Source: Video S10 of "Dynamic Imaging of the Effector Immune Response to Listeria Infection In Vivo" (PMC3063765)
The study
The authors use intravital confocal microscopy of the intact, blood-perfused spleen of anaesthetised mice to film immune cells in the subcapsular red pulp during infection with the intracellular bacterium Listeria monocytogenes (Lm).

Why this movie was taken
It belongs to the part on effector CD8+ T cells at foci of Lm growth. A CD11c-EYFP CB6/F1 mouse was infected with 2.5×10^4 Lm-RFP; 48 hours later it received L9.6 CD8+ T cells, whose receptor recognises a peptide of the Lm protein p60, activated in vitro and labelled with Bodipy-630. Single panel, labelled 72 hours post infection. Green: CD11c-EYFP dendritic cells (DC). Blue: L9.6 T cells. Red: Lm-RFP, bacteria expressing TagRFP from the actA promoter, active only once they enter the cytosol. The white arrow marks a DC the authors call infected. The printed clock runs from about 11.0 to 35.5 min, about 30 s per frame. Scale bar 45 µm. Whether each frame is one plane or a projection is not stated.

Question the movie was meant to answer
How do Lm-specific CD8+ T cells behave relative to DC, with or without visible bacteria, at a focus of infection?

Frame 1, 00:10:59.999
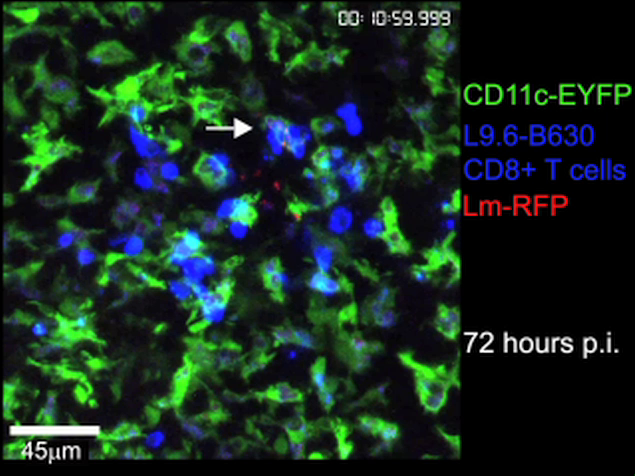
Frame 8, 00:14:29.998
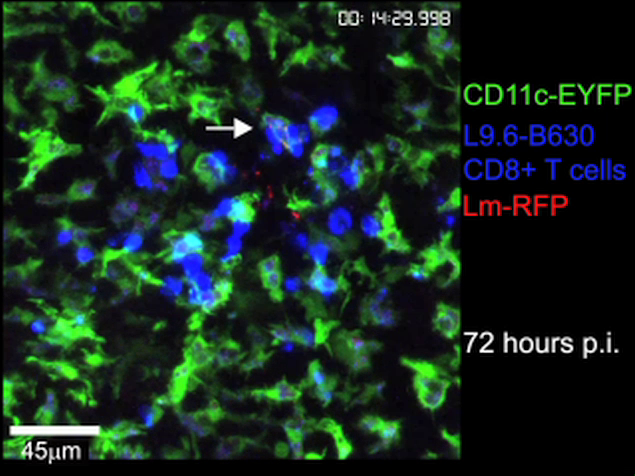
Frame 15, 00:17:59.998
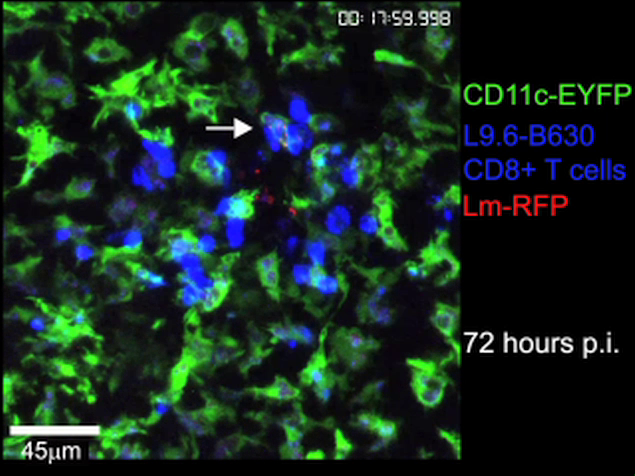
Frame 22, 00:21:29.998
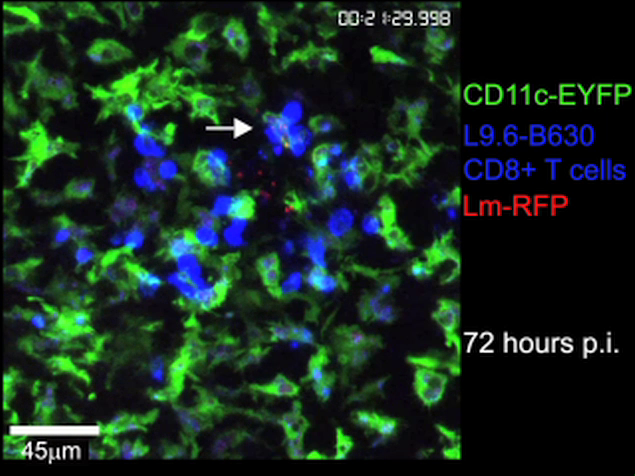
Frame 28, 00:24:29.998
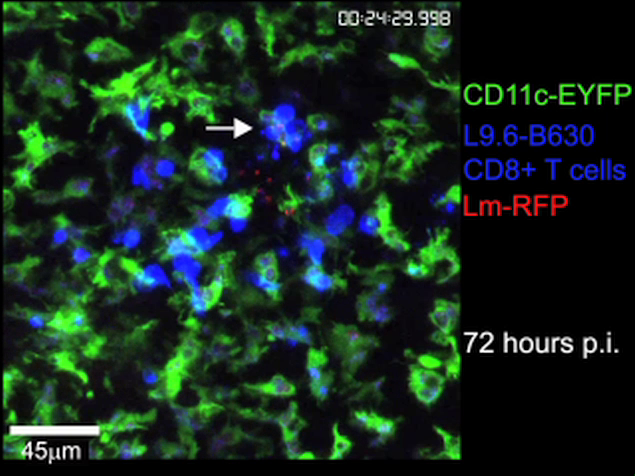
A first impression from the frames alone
Bacteria reporting actA promoter activity barely travel. Frames: the specks shift only a few micrometres over 24.5 minutes, and the two nearest the round DC remain recognisable neighbours to the end. Knowledge: ActA drives actin-based motility of cytosolic Listeria, which in cultured cells moves bacteria micrometres within a minute. Inference: these bacteria may be trapped in vacuoles, bound in dead-cell remains, damaged, or confined inside small host cells, with stable RFP recording earlier promoter activity. 30 s sampling could hide fast back-and-forth motion.

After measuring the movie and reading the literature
Listeria specks stay local but are not stuck
In a living mouse spleen the visible Listeria specks stay within about ten micrometres for 25 minutes, most within five, but a few in the middle of the focus shuttle about a cell's width, and the film cannot say what confines or moves them.

What cannot be settled comes first. No movie marks vacuoles, actin or viability, none has a bacterium lacking ActA, and all are sampled every 30 s. Why the bacteria stay local is untested.

What is seen: after drift removal, seven long tracks cover nearly all red detections in Video S10. Four of seven stay within 5 um over their length, including the pair beside the round dendritic cell, which is followed from first frame to last. None leaves the area. In four other movies, 169 of 246 tracks also stay within 5 um. So the first reader was right that most bacteria move little, and this is normal for these foci from 24 h to 5 days.

Three of seven, all in the middle of the focus, are different. They range 7-10 um, with a down-up-down trace. Static spots implanted in the same frames spread 0.24 um over 4 min against 2.7 um for specks, so the motion is real. One run of 9.5 um in four minutes is nearly straight (2.4 um/min). A confined random walk with the same steps gives one like it with probability 0.0008. It is one event chosen after looking, and identities cross in this group.

What moves them? Neighbours step independently, so not tissue sliding. In another focus with myelomonocytic cells labelled, speck steps hardly follow the surrounding cells (r 0.03-0.11), although implanted motion is recovered with r 0.95. That speaks against bulk carriage in that field. Fine host processes or slow actin-based motion remain. The speed does not decide: ActA-driven bacteria average 4.4 um/min in extract, and freshly injected bacteria in the paper's Fig 1E level off at roughly 2-4 um/min.

The gap around the specks is probably full of unlabelled cells (inference): by 48 h most Lm-RFP are outside dendritic cells (Fig 3D). A bacterium in one such cell could range only about 10 um, whatever drives it. Vacuolar life is known in cultured cells (PMC5708623) and neutrophils (PMC11980584), and could explain the quieter specks, but nothing here tests it.

The paper plots T cell motion for this experiment (Fig 8), not bacterial motion. Its Text S1 could not be opened. What remains new is a set of displacement numbers: local, mostly small, not immobile.

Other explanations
1. Vacuoles, damage or death with stable RFP (about 0.25 as the main reason for the local specks). For: 4 of 7 tracks under 5 um; most specks in the other movies likewise local; Lm in bovine neutrophils stay in vacuoles with no actin (PMC11980584). Against: the authors read RFP as live bacteria, and its loss by day 7 goes with culture counts; 3 of 7 tracks range 7-10 um. Untested here.

2. Slow or intermittent actin-based motion confined in a cell (about 0.3 for some central specks). For: one straight 9.5 um run, neighbours independent, bulk carriage near null. Against: one run, picked after looking; 2.4 um/min is below the 4.4 um/min mean in extract. Bodipy-labelled bacteria minutes after injection, too early for actA motility by inference, level off at roughly 2-4 um/min in Fig 1E (read off the plot), so this speed does not need ActA.

3. Fast back-and-forth hidden by 30 s sampling: cannot be excluded.

4. Drift, jitter or focus artefact for the central movement: below 0.05. Static implants 0.24 um. Specks also flicker, so they may move in z; 2D spans are then lower limits.

5. Identity swap in the central group: about 0.2; would lower net travel of single bacteria, not the fact that red signal moves.

6. Transport by fine host-cell processes: about 0.3 for central specks, not excluded.

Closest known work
Nearest: PMC3063765 (opened), the same movie; shows foci, MMC confined to them, and listeriopods, with no Lm-RFP tracking found. Left as new: only the numbers for speck displacement.
PMC5958313 (opened, passages): same strain type in liver foci, LM-RFP never seen outside the focus proper; no bacterial tracking in the passages read.
PMC5708623 (opened, passages): Lm lose ActA and sit in LAMP1+ vacuoles by 72 h in cultured human cells. Same idea as the trapping reading; other cells, in vitro.
PMC11980584 (opened, passages): Lm held in neutrophil vacuoles without actin, ex vivo.
PMC2699634 (opened, passages): ActA-driven speed in extract, 0.073-0.093 um/s; benchmark only.
PMC5727416, PMC5644667 (abstracts only): GBPs stop actin-based motion of Shigella.

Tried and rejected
My earlier reading that the first reader's 'barely travel' fails was too strong: in other movies 169 of 246 tracks span under 5 um, so it fits most specks. Earlier 'not supported' changed to 'cannot tell', because confinement in host cells was one of the first reader's options and was not tested. Earlier T cell comparison was not matched for duration; matched one given. Carriage test now has a positive control (r 0.95), so its near-null result counts against bulk host carriage in S4 48 h. The control moves a rigid disc and is easier than real cells. Median instantaneous speed dropped: a static synthetic spot reads about 1 um/min with integer peaks. The EYFP-body correlation used a crude green window. First carriage script failed on syntax.

